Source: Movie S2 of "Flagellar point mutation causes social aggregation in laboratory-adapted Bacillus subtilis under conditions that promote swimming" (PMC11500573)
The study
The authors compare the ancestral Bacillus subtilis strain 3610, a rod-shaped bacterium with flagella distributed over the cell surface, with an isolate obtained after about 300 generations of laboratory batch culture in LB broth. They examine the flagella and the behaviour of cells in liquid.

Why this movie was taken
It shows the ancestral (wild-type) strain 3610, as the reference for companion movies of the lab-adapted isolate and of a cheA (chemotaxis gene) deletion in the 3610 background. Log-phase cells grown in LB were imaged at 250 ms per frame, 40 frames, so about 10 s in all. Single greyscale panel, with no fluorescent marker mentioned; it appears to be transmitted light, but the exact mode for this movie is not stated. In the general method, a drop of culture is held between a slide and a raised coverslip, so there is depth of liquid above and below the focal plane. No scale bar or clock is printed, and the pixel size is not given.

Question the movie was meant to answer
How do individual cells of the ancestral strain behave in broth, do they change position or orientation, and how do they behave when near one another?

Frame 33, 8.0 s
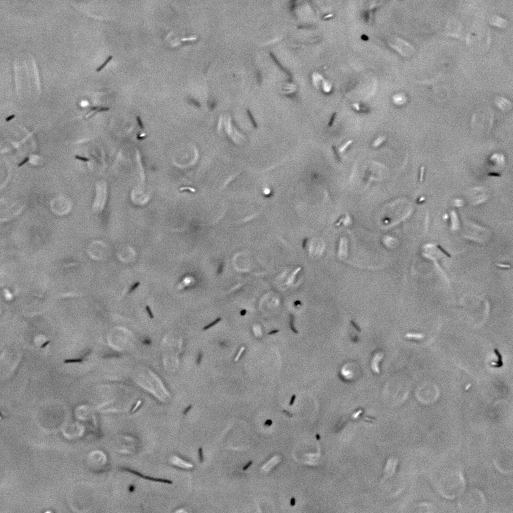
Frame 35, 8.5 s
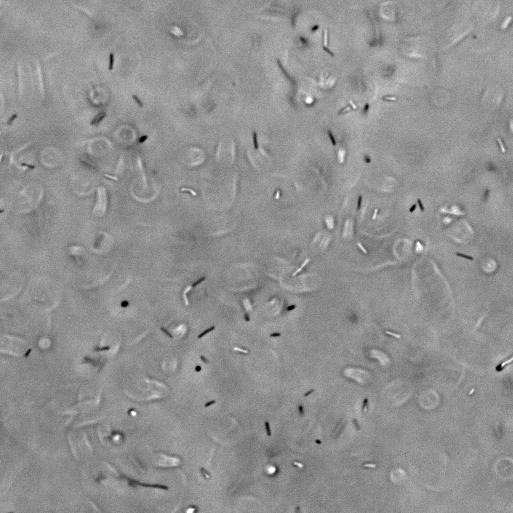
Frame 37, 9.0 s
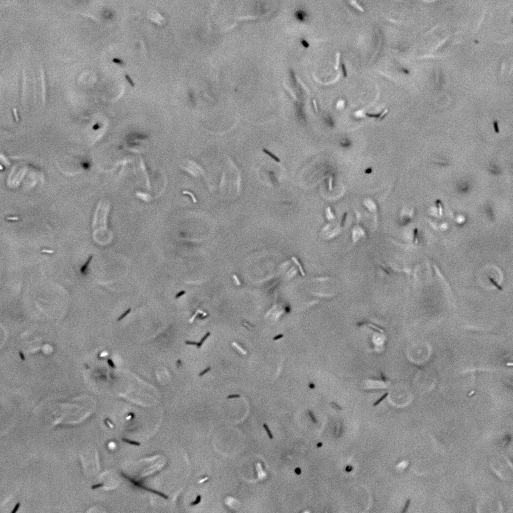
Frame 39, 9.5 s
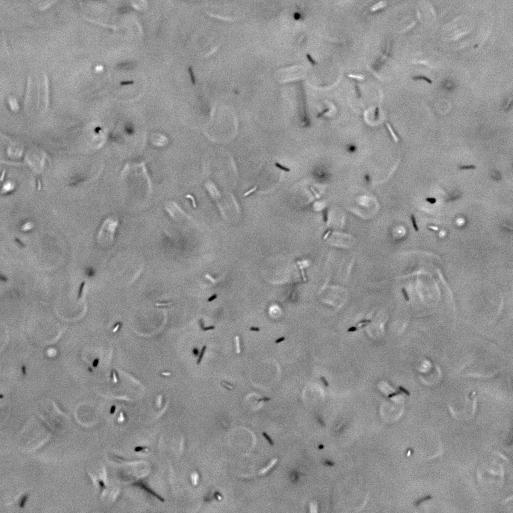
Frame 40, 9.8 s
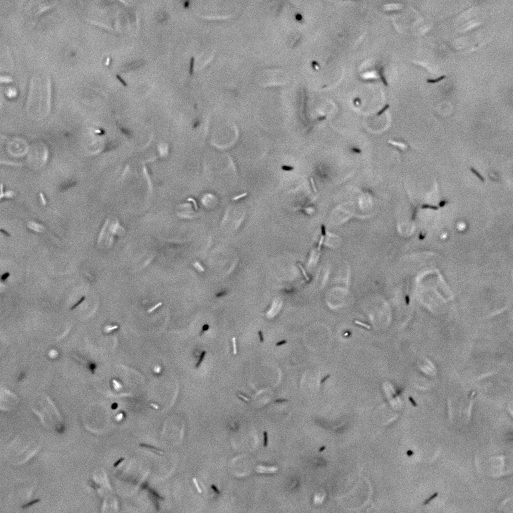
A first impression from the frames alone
Two separate rods come together end to end, then fold like a hinge for about a second. At 8.5 s two dark rods are distinct, with a clear gap between them. At 8.8 s they share a vertex as a wide V. The V stays joined at 9.0 and 9.2 s while its angle narrows, and at 9.5-9.8 s a tightly folded or overlapping pair is still in that place. The notes read hinged pairs mainly as undivided daughters, but these two seem to have started apart. If contact is real, some hinged doublets form by pole-to-pole association of ancestral cells. That would be a weak, transient version of the attachment seen in the lab-adapted isolate. Overlap in depth, or mistaken identity at 8.5 s, is the main alternative.

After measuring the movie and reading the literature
Two separate swimming bacteria briefly meet end-on
In one event, two Bacillus cells that had been swimming apart came tip to tip for about half a second, looking like one hinged rod, and then came apart, which is most simply a brief collision and not sticking.

What cannot be tested comes first: one focal plane, four frames a second and no labels give no depth, no proof of touch and no measure of adhesion. This is one event in one wild-type movie.

The first reader saw two dark rods come together end to end and fold. The first half holds. The longer rod can be followed alone from frame 25 and the shorter from frame 29, when they are 99 px apart; the gap is 29 px in frame 35 and 1-3 px in frames 36-38. So this pair was not two undivided daughters, unless the short rod's identity was lost at its longest step, just before they met. The lesson is limited to this pair: of the five multi-frame Vs I viewed, only this one clearly started apart.

The second half does not hold. At 9.5-9.8 s there is no folded pair. The shorter cell's image shortens as it tips up; in frame 39 it is an end-on dot 6 px beside the middle of the long cell and 10 px from the pole it had met, and in frame 40 a blur toward the other end. The 'hinge' is at least partly a cell tilting out of plane. They coincide for three samples: 0.5 s seen, under 1 s.

Was there contact? Overlaying altered copies of the movie on itself, so that cells kept their motion but could not touch, gave 2 runs of three or more frames in 527 chance Vs, 0.03 expected per movie. This favours a real encounter, but the event was picked because it was striking, and the shorter rod was paler just before and slightly paler during the V, so a depth offset remains possible. I put contact at about 70-75% and overlap at about 25%.

Was there attachment? The short cell slows and the long cell makes two of its larger turns, but similar values occur in free movement, and they part. A collision is enough; a weak bond is neither shown nor excluded.

Does it repeat? Not clearly. In the cheA movie, none of eight multi-frame Vs is a clear three-frame meeting; one two-frame V between frames with separate rods may be a brief meeting or a crossing. Bright rods in the main movie gave no multi-frame V. SH2 cells do not approach one another here.

The paper says SH2 cells stick on contact and wild-type cells run and tumble; it does not describe wild-type encounters, and its Figs 3 and 4 show no wild-type round aggregates. Many encounters filmed fast with depth, in wild type and A259T, would decide it.

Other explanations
1) Overlap in projection, no contact: about 25%. FOR: chance crossings are common, 0.18 to 0.30 per frame in three versions of the control against 1.05 Vs per frame observed; dense field; post hoc choice; contrast difference; L ends beside R's far half. AGAINST: 3-frame persistence is rare in the control.
2) Short-lived adhesion or flagellar tangling: about 7%. FOR: shared motion for two intervals, with L slower (8.7, 7.7 px after 20.8) and R turning +19 and +21 deg, among its largest turns. AGAINST: such L steps (8.8, 8.9) and one R turn (24 deg) also occur free; R's step is 7.2 px before and 6.0 after; they part within a second. These data are too few to exclude a weak bond.
3) Mistaken identity of L at the long step 35-36: about 3%. No other dark candidate is evident near it in frame 35. Undivided daughters: excluded for this pair unless L's identity is wrong, since R was tracked alone.

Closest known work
Nearest opened: PMC11500573 (source): SH2 cells with HagA259T flagella stick on contact. Same: two cells meeting in liquid. Differs: lasting attachment in a mutant. What is left as new is only one described wild-type meeting that looks like a hinged doublet.
PMC5328975 (opened by keyword): Cronobacter autoaggregation requires FliC flagella, not motility; bulk, lasting, another species. PMC6203773 (search opening read; keyword look-up gave no match): interacting B. subtilis in dense suspension, not pairs. PMC7940165 (search opening only): simulated bundles on single cells. PMC4659942 (search opening only): 3D tracking from phase-contrast diffraction patterns, a method that could settle depth. That swimming bacteria collide and part is established knowledge; PMC3131322, recalled from memory as work on bacterial scattering, is not in the open collection and is unchecked. Nine searches found no report of brief pole-to-pole meeting in wild-type B. subtilis; the search is shallow, so this is weak evidence of absence.

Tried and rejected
Second case among dark rods: 6 multi-frame V runs detected; 5 viewed, 1 (this event) is clearly apart-then-joined, 3 (frames 28-32, 13-14, 21-22) look joined on coming into view, and 1 (12-13, near 83,90) is too cluttered to tell; one 2-frame run (31-32, near 284,64) was not viewed. Bright rods: 13 Vs in 40 frames, no run of 2 or more; this bright detector has no positive control. Persistence of the fold to 9.8 s: rejected. Bond from slowing or locked turning: not distinguishable from free motion. First long chance control timed out, rerun; the bright plot failed when no runs existed, and cheA was rerun. No chance control was run in cheA.

